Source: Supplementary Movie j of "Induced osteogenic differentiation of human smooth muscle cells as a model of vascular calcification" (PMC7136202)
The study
The authors isolate smooth muscle cells from diseased human arteries, compare them with commercial cells from a healthy coronary artery, and test how the culture medium (VascuLife, DMEM or M199) affects their markers, contractility, proliferation and response to osteogenic stimulation.

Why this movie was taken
It is part of a contraction assay in which cells are stimulated with 10 µM carbachol. Movies g–j show cells of donors ID3–6 moved to VascuLife medium for one passage before stimulation; by that order, j should be donor ID6 (patient-derived, first expanded in M199 with FGF, EGF, insulin and ascorbic acid), though the file does not name the donor. Single panel, greyscale transmitted light, no fluorescent marker. The stated recording is 15 min at 37 °C; the printed clock runs from 0 to about 14 min, with roughly 23 distinct images (about 40 s apart, estimated). The exact moment of carbachol addition is not stated. Scale bar 500 µm.

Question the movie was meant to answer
Does the area or shape of the cells change during carbachol stimulation in this medium, and if so, in which cells and by how much?

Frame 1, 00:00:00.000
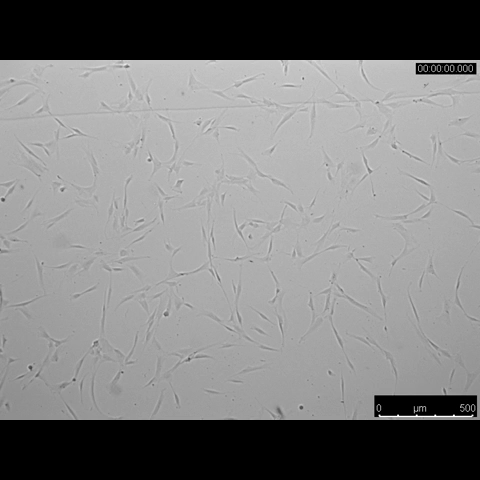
These are human arterial smooth muscle cells, probably from donor ID6, growing on a culture surface without the layered matrix and neighbours of an artery wall. In contractile smooth muscle, carbachol activates muscarinic receptors, mainly M3. Gq and phospholipase C then raise IP3, calcium leaves its stores, and calmodulin switches on myosin light-chain kinase, while RhoA/ROCK restrains the opposing phosphatase. Myosin pulls on actin bundles anchored at adhesions, so a cell shortens only if its force overcomes its grip on the substrate; otherwise tension can rise with little change in outline. Cultured cells often lose receptors and contractile proteins, so the assay asks whether this machinery still works after a passage in VascuLife.

At clock zero the cells are adherent, spread and sparse. Most are slender spindles, many roughly 100–250 µm long, with tapering processes that touch neighbours in loose chains; a few are broader and so thin that they give little contrast. Only scattered bodies are compact and round, possibly poorly attached, dividing or dying cells. The gaps leave room for retraction to show. Spindle shape alone does not prove a contractile phenotype, and because the time of carbachol addition is unknown, this is a reference state, not necessarily an unstimulated one.

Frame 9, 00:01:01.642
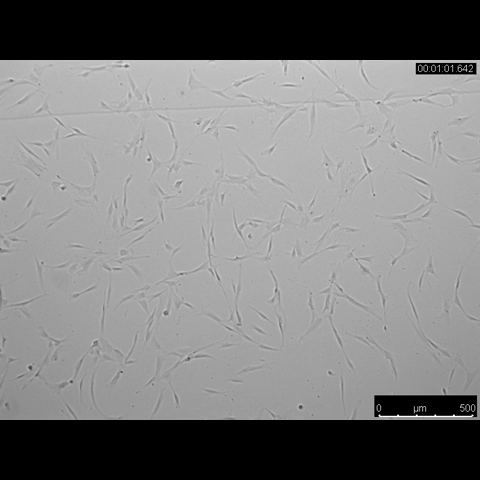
The cells hold their shape through the first minute, with no clear shortening across the population. Spindles keep their length, fine processes still bridge the same neighbours, and the branched chains keep their junctions. The thin, broad cells have not pulled in their edges, and most compact round bodies remain where they were. One small round body, at the lower-left tip of a spindle where it meets a granular neighbour, shifts by nearly 20 µm while the contact holds. It may be a rounded process tip being pulled, or a loosely held body on it.

In responsive smooth muscle, calcium rises within seconds of muscarinic activation and myosin phosphorylation usually follows within about a minute, so if carbachol was already present, early signalling could be under way unseen. Myosin may be raising tension against firm adhesions without moving them, or these cultured cells may have too few M3 receptors or too little contractile protein to respond. Equally, the drug may not yet have reached them. Unchanged outlines rule out only a fast, large retraction, not force generation.

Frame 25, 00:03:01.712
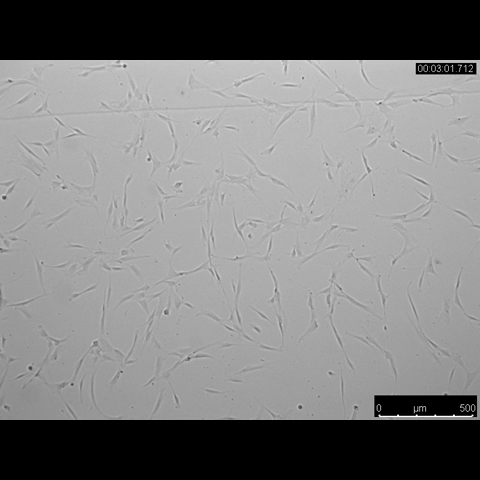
Two neighbouring cells lose their hold on each other between one and two minutes, the first clear retraction, although the population shows no coordinated contraction by three minutes. Right of the lower centre, a broad, pale cell reached up to a branched cluster. Its upper end lets go and draws back roughly 40–50 µm toward the spindle beside it, gathering into a dense corner, while its lower tip stays anchored. In the same interval the spindle that faced it in the cluster pulls upward, its dense body shortening from about 90 to 65 µm by three minutes. Both shortening away from the lost contact suggests that they were pulling on each other and that a cell–cell or shared adhesion failed; which gave way first is unresolved.

A short, isolated spindle in the lower centre also draws its ends in between one and two minutes, its dense body going from nearly 80 to about 55 µm. Actomyosin shortening could do this, but so could ordinary tail release during migration.

Elsewhere long spindles keep their tips and most junctions hold. If carbachol is already acting, force is borne mainly by adhesions, or receptor and contractile-protein levels are low. Three cells changing together could be an early response in a few cells, but nothing here dates the stimulus.

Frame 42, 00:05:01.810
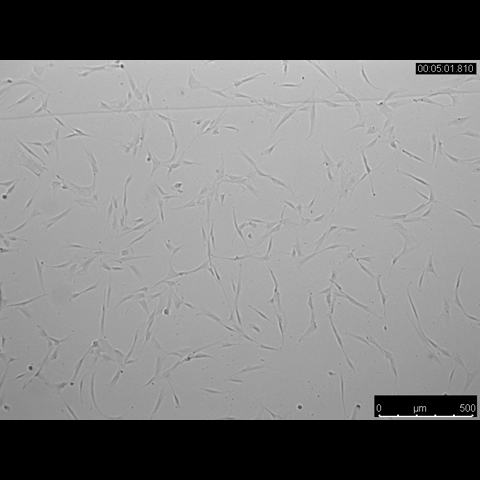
The smooth muscle cells still show no coordinated shortening at five minutes. Long spindles keep both ends anchored, most chains stay connected, and the broad, thin cells hold their margins, so there is no sign of a slow, shared retraction building up after a delayed start. If carbachol has been present throughout, early calcium-driven myosin activation would probably have peaked by now, leaving RhoA/ROCK to sustain any tension. Either the adhesions are holding against that tension, or too little force is being made; outlines alone cannot separate these.

The pair that separated earlier does not re-join. The pale cell keeps its new corner, but its former partner in the cluster goes on shortening slowly, its dense body falling from about 65 to just over 50 µm. A slow creep after a fast release fits continued cortical and actomyosin tightening in a cell that has lost one anchor. The short spindle in the lower centre stays compact without clear further shortening.

At the upper left, a small, round, dark cell does the opposite: it slowly elongates and pales, with a clearer thin process toward its arched neighbour. It is probably flattening onto the surface, so ordinary adhesion and protrusion continue in the same field.

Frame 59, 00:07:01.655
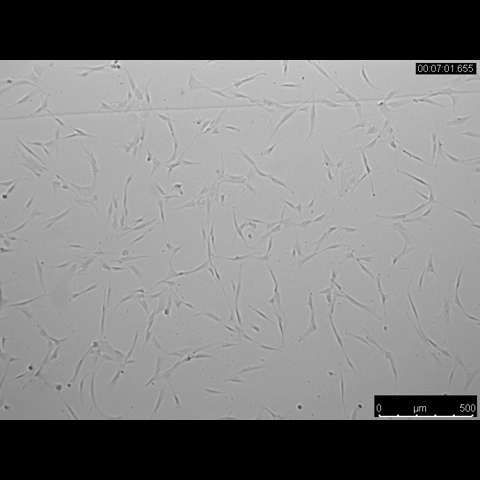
Individual smooth muscle cells draw in between five and seven minutes while the population keeps its length: long spindles hold both tips, most chains stay joined and the broad, thin cells keep their margins.

The clearest case is at the lower left. A low, granular cell had been bridging from a chain on one side to the tip of a spindle on the other. Between six and seven minutes it loses the spindle, its body shifts roughly 20 µm away from it and becomes compact, dark and round, while the thin process to the chain remains. The flat body disappears as the round one appears, so this is most likely the same cell recoiling after an adhesion failed, with cortical actomyosin rounding it up. Apoptotic shrinkage is less likely but not excluded, and mitotic rounding usually takes longer.

Above and to its right, in a cluster left of centre, a pale cell pulls in its free end by some 25 µm between five and six minutes and gathers into a dense arch, without dragging its neighbours. Near the centre, a faint, spread cell draws into a spindle and lines up with the next cell in its chain.

These events are staggered and separate, which suggests each cell's own balance of tension and grip rather than one shared muscarinic contraction.

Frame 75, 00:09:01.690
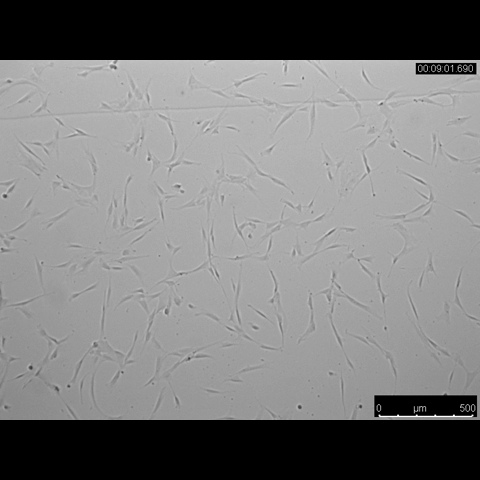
Most smooth muscle cells still hold their length and contacts at nine minutes, but several change shape individually, which suggests local force or adhesion loss rather than a shared contraction. Right of centre, the left-hand spindle of an arched pair becomes narrower and denser, mainly between seven and eight minutes and further by nine, while its neighbour keeps its outline. Actomyosin is probably drawing its thin margins inward and thickening the body along its axis.

Just above it, the fine process from a broad, very thin cell toward the chain below fades over the same minutes, as if a weak adhesion were letting go. Left of centre, a short spindle parts from a pale neighbour: its dense body shortens from about 40 to 33 µm and moves away, and the neighbour thickens. This is another pair that draws apart from a shared contact.

At the lower left, the cell that rounded up at seven minutes does not spread back over its old ground. It stretches again into a dense, compact body along the line between its two remaining processes, so the two anchors it kept now set its shape.

Carbachol could promote such changes by raising myosin activity, but ordinary migration does the same. Variable M3 receptor levels, contractile protein or grip could explain why only some cells change.

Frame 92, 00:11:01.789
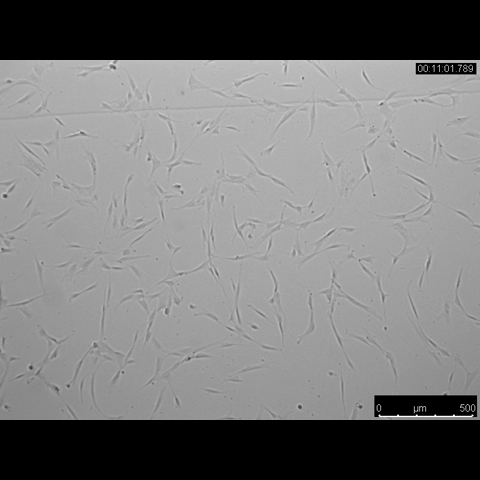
A few smooth muscle cells continue to draw in one by one, while most still hold their length and contacts. The clearest is the triangular cell at the right: between about nine and ten minutes it loses its broad lower corner and becomes a narrow, denser spindle, its base less than half as wide, then keeps that shape to eleven minutes. A fast collapse followed by a stable form suggests that a side adhesion gave way and tensed actomyosin pulled the thin margin in, while the adhesions along the long axis held. Spread area falls more than length.

At the upper left, one cell of a short chain gathers into a dense body between ten and eleven minutes and shifts away from its neighbour. The process linking them thins to a barely visible thread, so the body has pulled back while a trace of the link remains. The left spindle of the arched pair stays dense without clear further narrowing.

These staggered changes could reflect carbachol-raised tension exceeding each cell's grip at different times, but spontaneous retraction during migration looks the same without an untreated comparison.

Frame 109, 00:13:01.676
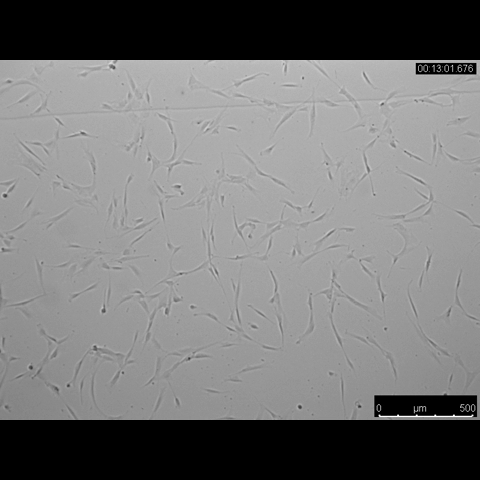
A long smooth muscle cell at the lower left loses its far anchorage and recoils, the strongest single-cell shortening so far. It spans roughly 300 µm down to a cluster until twelve minutes. By thirteen, its lower end has retracted to about half that length, leaving a dark, rounded body on a thin process that still points to the original upper end. Such a fast, one-sided collapse fits adhesion rupture, with prestressed actin bundles and membrane springing back and myosin probably helping to gather the body.

In the same interval, a cell in the cluster below draws into a denser, narrower band. The two cells were probably pulling on each other, so losing the link let both shorten; which gave way first is unresolved.

At the far right, a small pale cell becomes denser and more angular, but most others hold their outlines. The recoil shows that tension was present, not that carbachol raised it; injury or migratory detachment remains possible.

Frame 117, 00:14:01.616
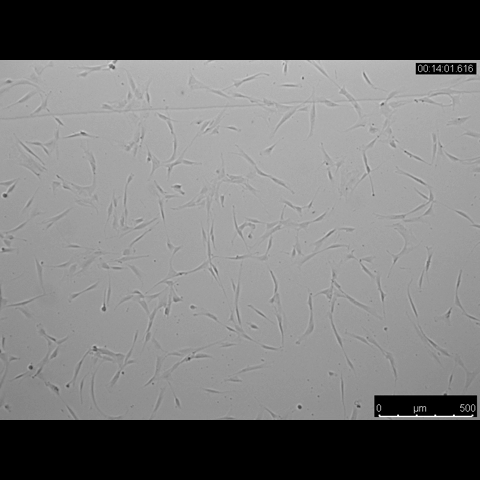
The recoiled smooth muscle cell at the lower left has almost settled: its dark body moves only slightly further, roughly 10 µm or less, toward the process that still holds it, and looks rounder. A fast collapse followed by slow creep fits elastic tension released when the far adhesion failed, then slower actomyosin and cortical tightening. The remaining adhesion still anchors the cell, and its outline does not re-spread. In the cluster below, the denser band keeps its new shape, so the paired shortening does not spread to neighbours.

Elsewhere the spindles keep their tips and contacts, and the thin cells hold their margins. Over the whole recording, then, these cells show no coordinated loss of area: the typical spindle is within a few per cent of its starting length. Around a dozen cells shorten, narrow or round up, one or two contacts at a time, from the second minute to the thirteenth. Variable adhesion or muscarinic responsiveness could explain this, as could spontaneous retraction. Without an untreated comparison or a force measurement, the outlines do not show that carbachol caused it, nor exclude isometric tension.

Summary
In smooth muscle, carbachol acts through muscarinic receptors, calcium and RhoA/ROCK to activate myosin. Actin bundles then pull on adhesions, and a cell shortens only where force exceeds grip. Here, sparse, spindle-shaped human arterial cells joined in loose chains showed no coordinated contraction.

Individual cells drew in at different times from the second minute on. Between 1 and 2 min a pale cell right of the lower centre let go of a cluster, its partner there shortened, and a short spindle in the lower centre compacted. A cluster cell left of centre gathered in between 5 and 6 min, and a granular lower-left cell lost one neighbour and rounded up between 6 and 7 min, then re-elongated between its remaining processes. The left spindle of an arched pair narrowed and a pair left of centre separated between 7 and 9 min; the triangular cell at the right collapsed between 9 and 10 min and an upper-left chain cell between 10 and 11 min. Between 12 and 13 min a long lower-left cell recoiled to about half its length while the broad cell it touched condensed. The staggered timing fits local adhesion failure under tension.

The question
Partly answered. Most cells kept their area and shape: among about 50 spindles matched between 1 and 14 min, median length and area changed by about 1% or less. Around a dozen cells shortened, narrowed or rounded, spread through the recording. The recoiled lower-left cell lost about half its length (12 versus 13 min). The dense body of the cluster partner went from about 90 to 65 µm between 1 and 3 min and kept shortening. The triangular cell lost over half its basal width but less of its length (9 versus 10 min). The movie argues against a large, shared loss of area, but cannot attribute the few changes to carbachol: the addition time is unknown and no untreated control is shown. Tension without shortening remains possible.

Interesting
1. Shape loss is abrupt, then either stable, as in the triangular cell, or followed by slow creep, as in the early cluster partner. Adhesions may fail at a threshold, so outline change would report grip as much as contractility. Moderately sure. Test with traction force microscopy and labelled paxillin, with and without carbachol, ROCK inhibitor or blebbistatin.

2. Cells on both sides of a lost contact shorten in the same minute: the early pair at 1–2 min and the lower-left pair at 12–13 min. In the study's movie i, two linked spindles likewise spring apart between 10 and 11 min. They were probably pulling on each other, so chains could balance force between cells and hide contraction. Moderately sure for the pulling; the order of failure is unresolved. Test by laser-cutting single links, measuring recoil, and imaging faster.

3. Only a few cells change, and at different times. This could reflect uneven M3 receptor, contractile protein or adhesion levels after culture, or ordinary migration. In other work, many cultured human coronary smooth muscle cells gave no calcium response to 3 µM carbachol (PMC8446542). The variability is clear; its cause is not. Test with calcium imaging during timed carbachol addition, then stain the same cells for M3, smooth muscle myosin and vinculin, alongside vehicle and atropine controls.

